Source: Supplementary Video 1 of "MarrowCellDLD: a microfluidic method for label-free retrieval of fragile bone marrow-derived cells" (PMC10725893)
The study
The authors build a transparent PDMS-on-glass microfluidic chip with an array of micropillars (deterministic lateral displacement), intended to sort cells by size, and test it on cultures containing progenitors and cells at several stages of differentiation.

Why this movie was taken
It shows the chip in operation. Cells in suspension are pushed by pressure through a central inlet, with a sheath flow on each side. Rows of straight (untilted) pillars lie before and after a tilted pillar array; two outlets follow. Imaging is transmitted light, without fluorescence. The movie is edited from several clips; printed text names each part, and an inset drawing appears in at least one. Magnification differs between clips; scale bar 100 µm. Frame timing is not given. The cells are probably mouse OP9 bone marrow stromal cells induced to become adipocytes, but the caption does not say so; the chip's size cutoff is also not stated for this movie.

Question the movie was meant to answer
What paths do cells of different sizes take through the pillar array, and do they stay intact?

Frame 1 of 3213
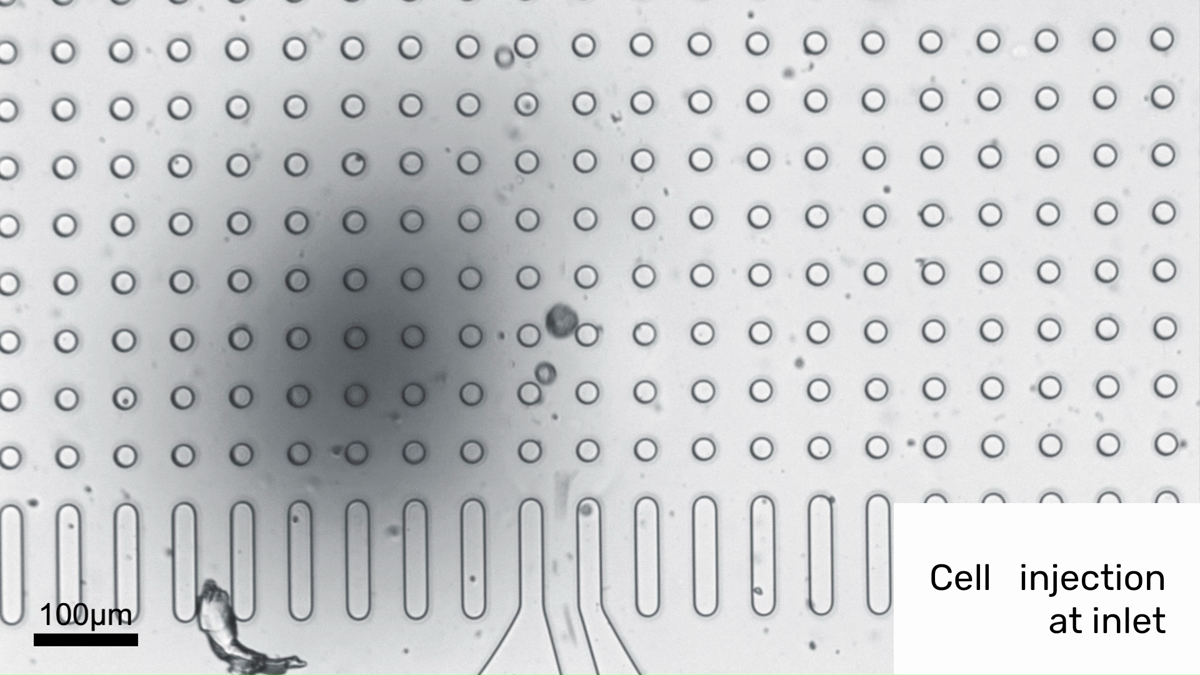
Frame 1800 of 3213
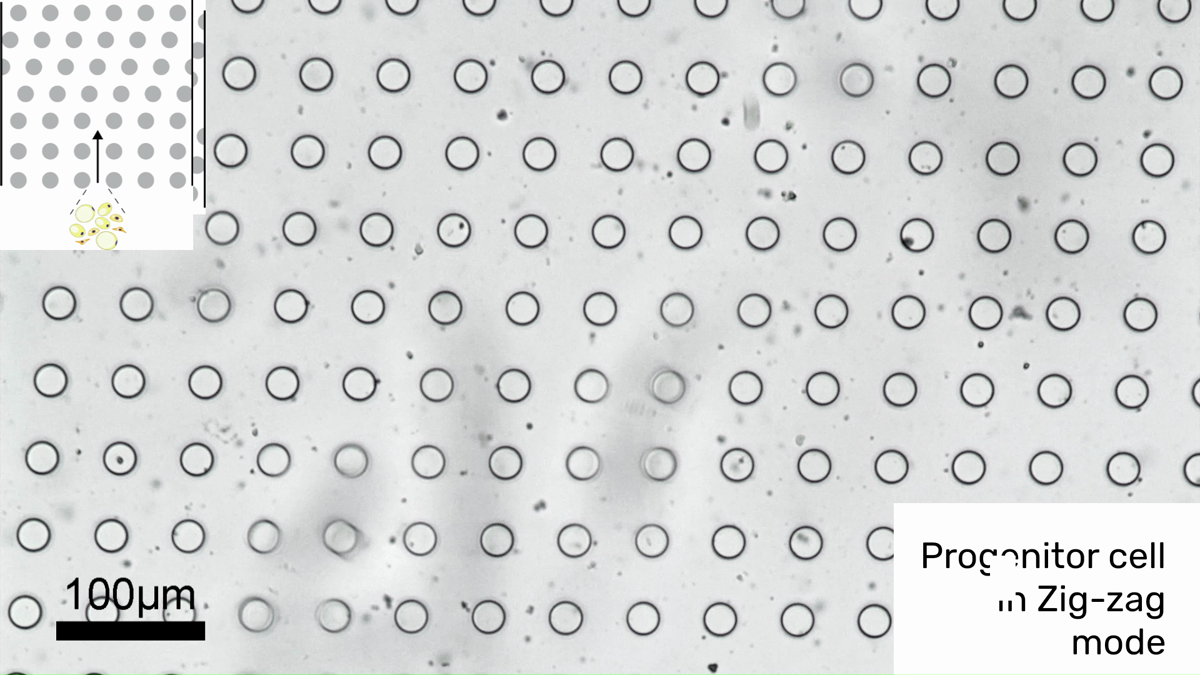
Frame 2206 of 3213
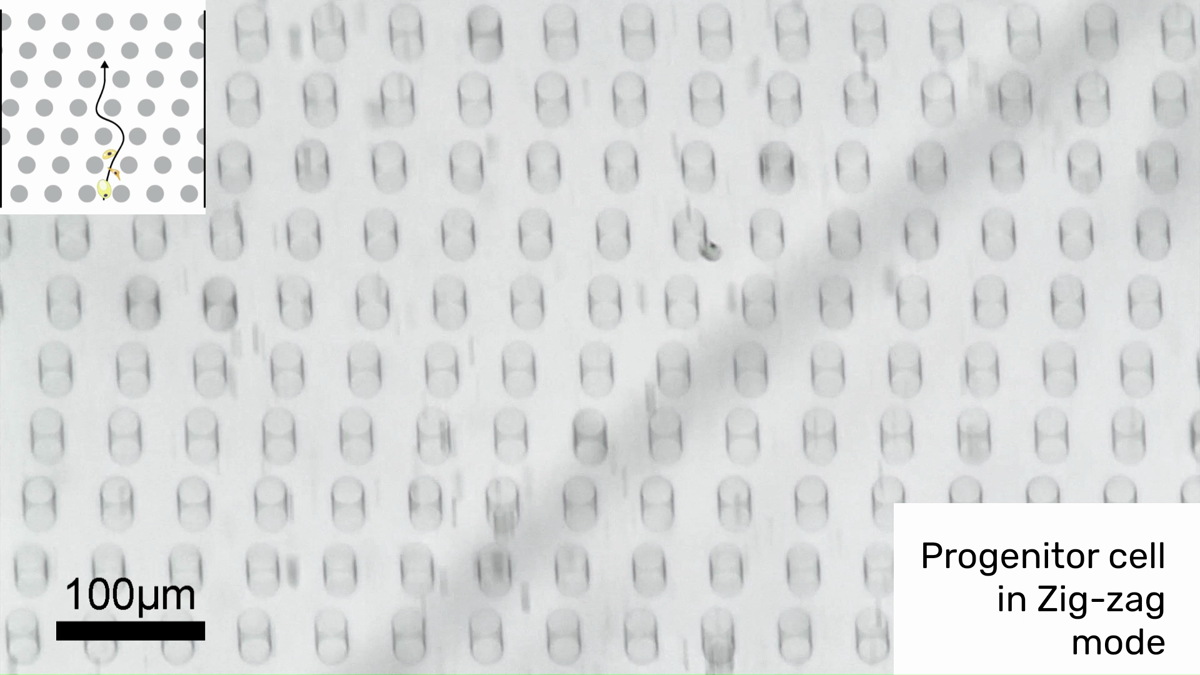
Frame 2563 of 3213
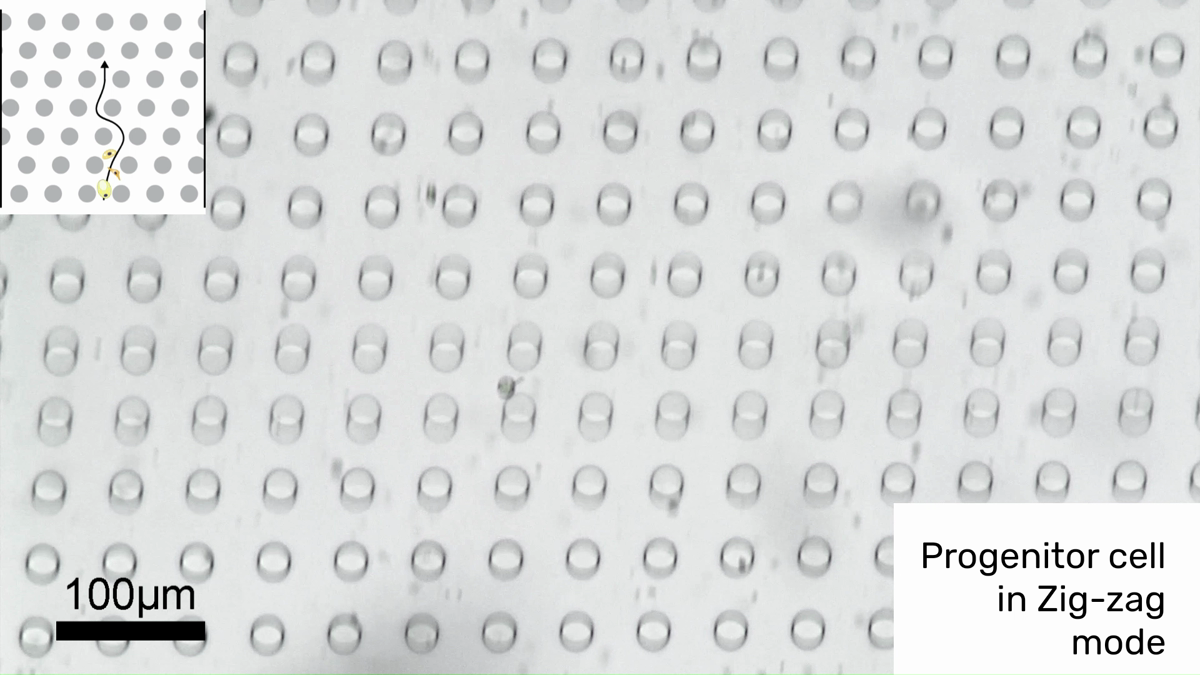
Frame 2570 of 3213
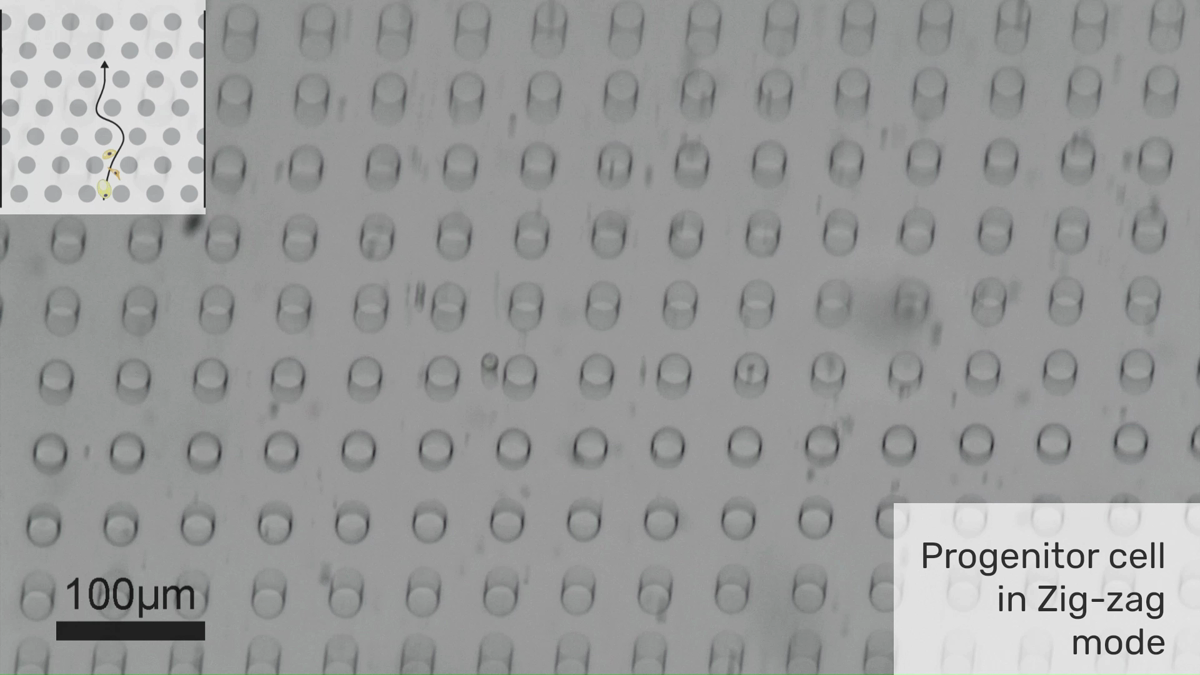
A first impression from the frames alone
Touching cells stall on a pillar, roll around it and stay paired. Two small cells enter touching, stop against a pillar while neighbours move on, then roll around it and leave still together, changing orientation. Flow around a pillar that does not separate them suggests adhesion (residual cell-cell junctions, sticky DNA, or late division), not chance proximity. Inference: two adhering progenitors could act as one larger particle and be bumped into the large-cell outlet, so purity could depend on stickiness as well as cell size. The stall also suggests weak, reversible contact with the pillar. The fate of this pair in the tilted array is not shown.

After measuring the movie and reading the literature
Joined cell pair pauses on pillar, rolls off
In a cell-sorting chip, one joined pair (a round cell and a paler, irregular body) pauses on a pillar it meets head-on, rolls around it and leaves still joined; two lone cells pause in the same way, so the pause is not special to pairs, though its cause was not tested.

What could not be tested comes first. The flow was not measured, no adhesion was blocked, and the pair is not followed into the tilted sorting array. The cause of the stop and the pair's fate are therefore inferred or unknown.

The event itself is real, in one pair. It enters by frame 889, stops upstream of one pillar from 901 to about 919-925, rolls off and leaves the view at 973 still joined. Between 901 and 925 it advances 6 px while a free cell advances 204 px.

The two bodies very probably belong together. In 12 of 12 measured frames their centres are 12-19 px apart, while the pair makes about one full turn. Of 9 other close track pairs, none came to contact distance. One, however, did travel together at 47-73 px for 78 frames, so moving together is weaker evidence than I first wrote; the turning at contact distance is the stronger part. The pair may not be two like cells: the pale partner, with its flap, could be a blebbing or broken cell.

The stop is not peculiar to pairs. Among 28 tracks, 3 stop: this pair and two lone cells. Slow steps occur in 10 of 19 approach samples within 8 px of a pillar's axis and in 0 of 139 farther off. That is what slow flow at the leading face predicts. Against it, 4 of 7 tracks within 8 px did not stop; two of these were still fast by the inlet, and two slowed without stopping. Contact sticking would also occur near the axis, so some adhesion is not excluded. I put slow flow as main cause at about 75%. A larger aggregate crossing off axis does not stop.

The reader's wider inference, that joined pairs might be sorted as one large particle, is untested: 0 pairs were followed, and none of 15 tracks at the large-cell outlet could be resolved. The source paper already says its filter 'reduced doublets and clusters' and that removal was 'essential to guarantee cell purity'. Its cytometry is gated on single cells, so it cannot count pairs. Figs 2-6 show no such event. The nearest paper opened, PMC5446400, already shows clusters rotating and being sorted by orientation in pillar arrays.

Conclusion: an ordinary event, correctly seen. What is left as new is one example of a pair stopping, turning and staying joined.

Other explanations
(1) Chance contact or overlap at different heights, about 10%: unjoined neighbours can travel together (1 of 9 close track pairs), but none stayed in contact or circled each other; no unbonded touching control exists. (2) Weak reversible adhesion to the pillar as main cause, about 25%: for, 4 of 7 near-axis tracks passed without a stop, so position alone does not fix the outcome; against, stops occur only near the axis (0 of 139 samples beyond 8 px), where both slow flow and contact would act, so position cannot separate the two fully. (3) Late division, under 10%: unlike bodies, no bridge resolved. (4) One intact cell plus a blebbing or lysed body or debris, about 40%: flap and pale outline. (1) and (2) are separate questions from (3) and (4), so these do not sum to 100. (5) Repeated frames: rejected, 204 px of movement by another cell in the same frames. (6) Sorting of the pair as one large particle: untested, 0 pairs followed into the tilted array; long axis about 34-41 µm, single bodies at most about 23 µm, cutoff of this clip not stated.

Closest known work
PMC5446400 (opened at passages) is nearest: DLD isolation of tumour cell clusters; large clusters displaced by size, small ones tend to align so that short axes govern sorting, and pillar-induced rotation changes deflection (42 ± 12% capture with cylindrical pillars, 69 ± 10% with asymmetric). Same: joined cells rotate among pillars and orientation affects routing. Different: tumour cells, array built to catch clusters, no stop-and-roll on straight inlet pillars in the passages read. Left as new: one illustrated doublet in a marrow-stromal sample, with no sorting outcome. PMC10725893 (source, opened): doublets and clusters reduced by filter for purity. PMC13118485 (opened at passages): routing of microspheres and their clusters in DLD. PMC7770818 (review, opened at passages): cites cluster sorting and rotation of non-spherical particles. PMC11051830 (abstract only): single-cell capture by stagnation-point flow.

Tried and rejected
My earlier wording that only tracks within 3 px of an axis stopped, and that all of them did: rejected by the full approach test; 4 of 7 tracks within 8 px did not stop, including one at 2.8 px. That neighbours always disperse: rejected, one pair kept 47-73 px for 78 frames. Any duration in seconds: withdrawn, timing unknown. Frame repetition as cause of the stop: rejected. Stop specific to pairs: rejected by 2 lone cells. Doublet counts at outlets and aspect ratio in Video 2: not usable. Tail as proof of a sticky tether on the lone cell: unsupported, the tailless third cell also stops. Limits: 28 of 53 tracks were long enough (5 or more points) to use; background subtraction blends cells with pillars.

